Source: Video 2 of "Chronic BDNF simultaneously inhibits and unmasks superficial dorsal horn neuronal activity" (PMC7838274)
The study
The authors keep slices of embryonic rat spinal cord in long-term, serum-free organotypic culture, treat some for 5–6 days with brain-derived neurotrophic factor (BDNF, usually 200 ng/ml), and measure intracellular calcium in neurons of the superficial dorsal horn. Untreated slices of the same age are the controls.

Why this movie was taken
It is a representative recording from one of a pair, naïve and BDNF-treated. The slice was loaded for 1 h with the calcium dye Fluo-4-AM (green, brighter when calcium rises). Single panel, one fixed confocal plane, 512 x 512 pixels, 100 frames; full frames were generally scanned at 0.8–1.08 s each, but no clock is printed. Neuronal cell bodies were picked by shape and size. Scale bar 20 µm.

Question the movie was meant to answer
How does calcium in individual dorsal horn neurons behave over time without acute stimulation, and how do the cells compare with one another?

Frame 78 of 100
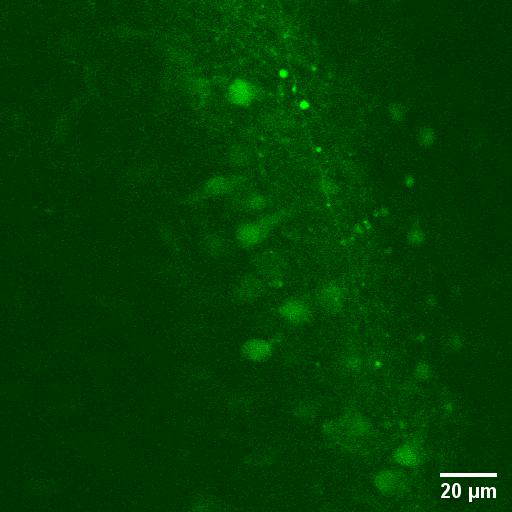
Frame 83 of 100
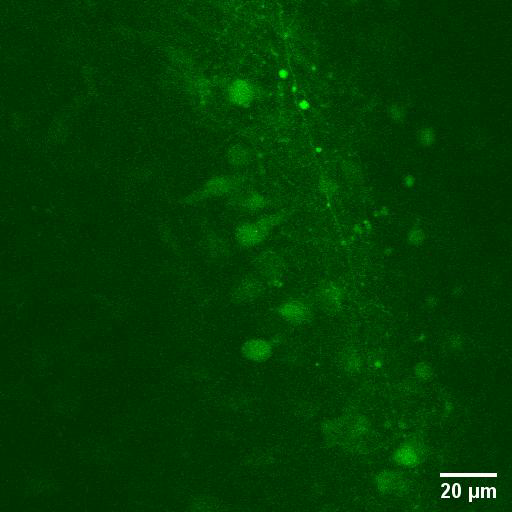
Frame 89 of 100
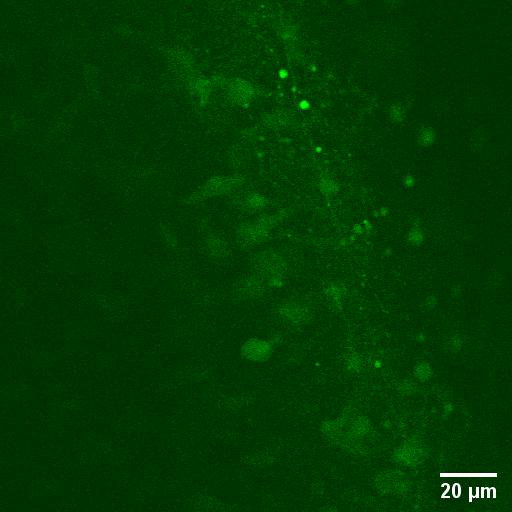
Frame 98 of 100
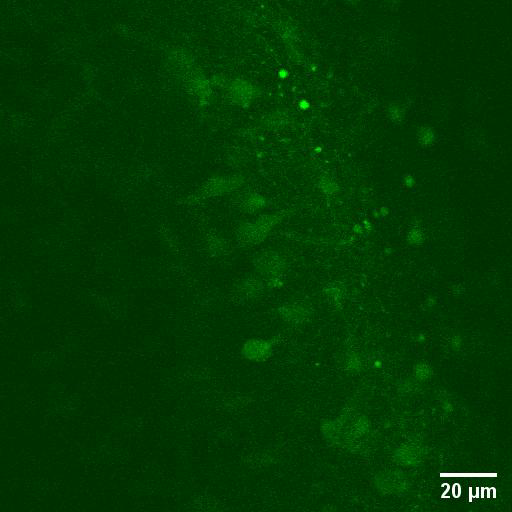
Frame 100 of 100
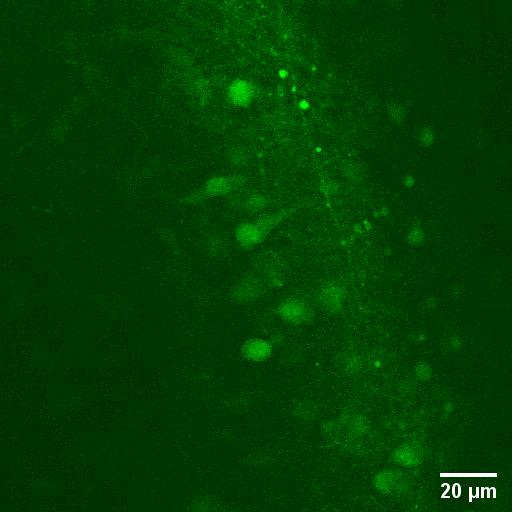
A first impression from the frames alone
A single silence far outside the normal spread of pauses ends in the strongest burst. From the onsets in the notes, the first eleven gaps are 6,5,7,9,9,5,8,8,6,9,5 frames (mean 7, SD about 1.7, CV about 0.24). That is much tighter than random firing would give. The last gap is about 17 frames, roughly six SDs longer, and the somata stay level through frame 98. The notes explain pauses by chance reignition after a brake, but such a narrow spread makes one 17-frame pause unexpected. Inference: one or two burst cycles may have been skipped because ignition stayed subthreshold, or the network may have changed state briefly, for example through more inhibition or a slow adenosine or potassium brake. The full-strength return argues against rundown.

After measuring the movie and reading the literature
Longest pause precedes the largest network burst
In one spinal cord slice whose neurons light up together about every seven frames, one of 12 pauses lasted about 17 frames with no visible failed attempt, and the next burst was the biggest of 13, roughly as expected if burst size grows with the rest that precedes it.

What cannot be tested comes first: this is one long pause in one slice, no drug or longer recording is available, and the paired movie does not repeat it.

The neurons and neuropil brighten together in brief bursts. The picture is scanned row by row, so each burst cuts in at a sharp row, which times it finer than a frame. Thirteen onsets were found. The first eleven gaps average 7.02 frames (SD 1.61); the twelfth, from 82.44 to 99.23, is 16.79. The first reader's numbers are right.

The pause is real silence within the field. Fluorescence follows the same decay as after earlier bursts and keeps falling to frame 98, with no duplicated frames or drift. No failed burst is visible: an artificial burst at 5% strength was detected at all eight positions, though weaker ones were mostly missed. At 2.39 usual cycles, the gap gives no particular support to skipped beats.

How strange the pause is depends on the model. Narrow distributions fitted to the first eleven gaps make it very improbable; a log-t prediction corrected for twelve gaps gives p=0.026; a dead time plus chance ignition makes it unremarkable. One event cannot choose. The authors' raster from a BDNF culture shows starred waves with gaps I read as roughly 6 to 32 s, which suggests uneven gaps are not foreign to this preparation.

The last burst is the largest overall, in 5 of 5 bands and 49 of 66 tiles. That has an ordinary explanation. Burst size follows the preceding gap (r=0.88 without the last burst; permutation p=0.0002) and not the following one. A saturating recovery curve fitted to earlier bursts predicts 1.43 for the final burst; 1.47 was measured. By absolute level the prediction is 1.21 and the measurement 1.38, still inside the interval. The rule is not uniform: it holds in 4 of 5 bands and is absent at rows 330-400 (r=0.15); it is positive in 64 of 66 tiles but strong in only 31.

Published work describes the same asymmetry in CA3 and other networks and links it to depression that recovers during quiet. I infer, without testing it, that the pause was a late ignition and the large burst reflects fuller recovery. A brief inhibitory or potassium/adenosine brake remains possible.

The paired movie, probably untreated, shows no outlying pause and no size-gap rule, but its events are small and partial, so BDNF dependence cannot be claimed. The source paper reports synchrony and frequency but, in what I read, no gap or recovery analysis; its supplementary figure images could not be opened. This is a new case of a known kind, with one unexplained long gap.

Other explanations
1. Skipped cycles with subthreshold ignition (about 20%). For: 16.79 could hold two gaps of 8.4 or three of 5.6, both within range. Against: 2.39 cycles is not near a whole number, and no failed burst of 5% or more was seen in the imaged strip. Failures outside the field, or weaker than 5%, are untested.
2. Brief change of network state, e.g. more inhibition or a slow potassium/adenosine brake (about 25%). For: improbable gap under narrow fits. Against: the preceding burst was small (0.89), not one expected to leave a large brake; the decay during the pause is normal; the returning burst lies near the recovery curve. Neither inhibition nor adenosine can be seen in this movie.
3. Missing or repeated frames, drift, focus loss or bleaching (under 5%). Against: no duplicates, no shift, continuous decay to frame 98. A cut within the flat part cannot be excluded, but it would make the true gap longer, not shorter.
4. Larger burst only from scan phase or a lower baseline (about 5%). Against: the effect survives the phase-corrected fit and the absolute-level measure, though the absolute measure weakens it (r=0.78).
5. Rundown: rejected, because the last burst is the largest.

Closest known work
NEAREST, PMC4837393 (opened by passages): cortex slice cultures. Its introduction reviews CA3 and several other networks in which burst size correlates with the previous interval and not the next. Same: the asymmetry found here. Differs: tissue, time scale, electrodes, no BDNF. It also notes dissociated spinal cultures in which bursts instead predict the following quiet time; that is not seen here. LEFT AS NEW: the same rule in this dorsal horn calcium movie, its absence in one band, and one unexplained long gap.
PMC7198714 (opened by passages): rodent spinal slice cultures whose bursts arise from irregular intrinsic activity amplified by recurrent excitation. Same: irregular ignition in cultured spinal networks. Differs: mainly ventral slices; no single-pause analysis in the passages read.
PMC4846382 (opened by passages): mixed-mode bursting in pre-Botzinger networks, where low-amplitude bursts fill the time between large ones. Differs: no small bursts are visible here.
PMC1857824, PMC11391507 and PMC9539274 (search abstracts only): spontaneous bursts in culture, embryonic cord bursts, and dorsal horn synchrony.
PMC7838274 (source, opened): see above.
The earlier BDNF organotypic-culture paper (the source's ref. 20) was not found in the search, so its traces are unchecked.

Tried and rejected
Failed burst at the expected time (frames 87-95): not found, with sensitivity of about 5% of a normal burst. Whole-number multiple of the usual gap: 2.39, not supportive. Preceding burst size as cause of the pause: no correlation with the next gap. Size of the previous burst as predictor of size: r=-0.33, p=0.33. Size effect caused by scan phase or residual calcium: survives both corrections. Rule uniform across the whole strip: rejected, absent at rows 330-400. Same rule in Video 1: absent. The first injection run used a window that hid small injections and stopped before the larger ones; it was replaced in a check.

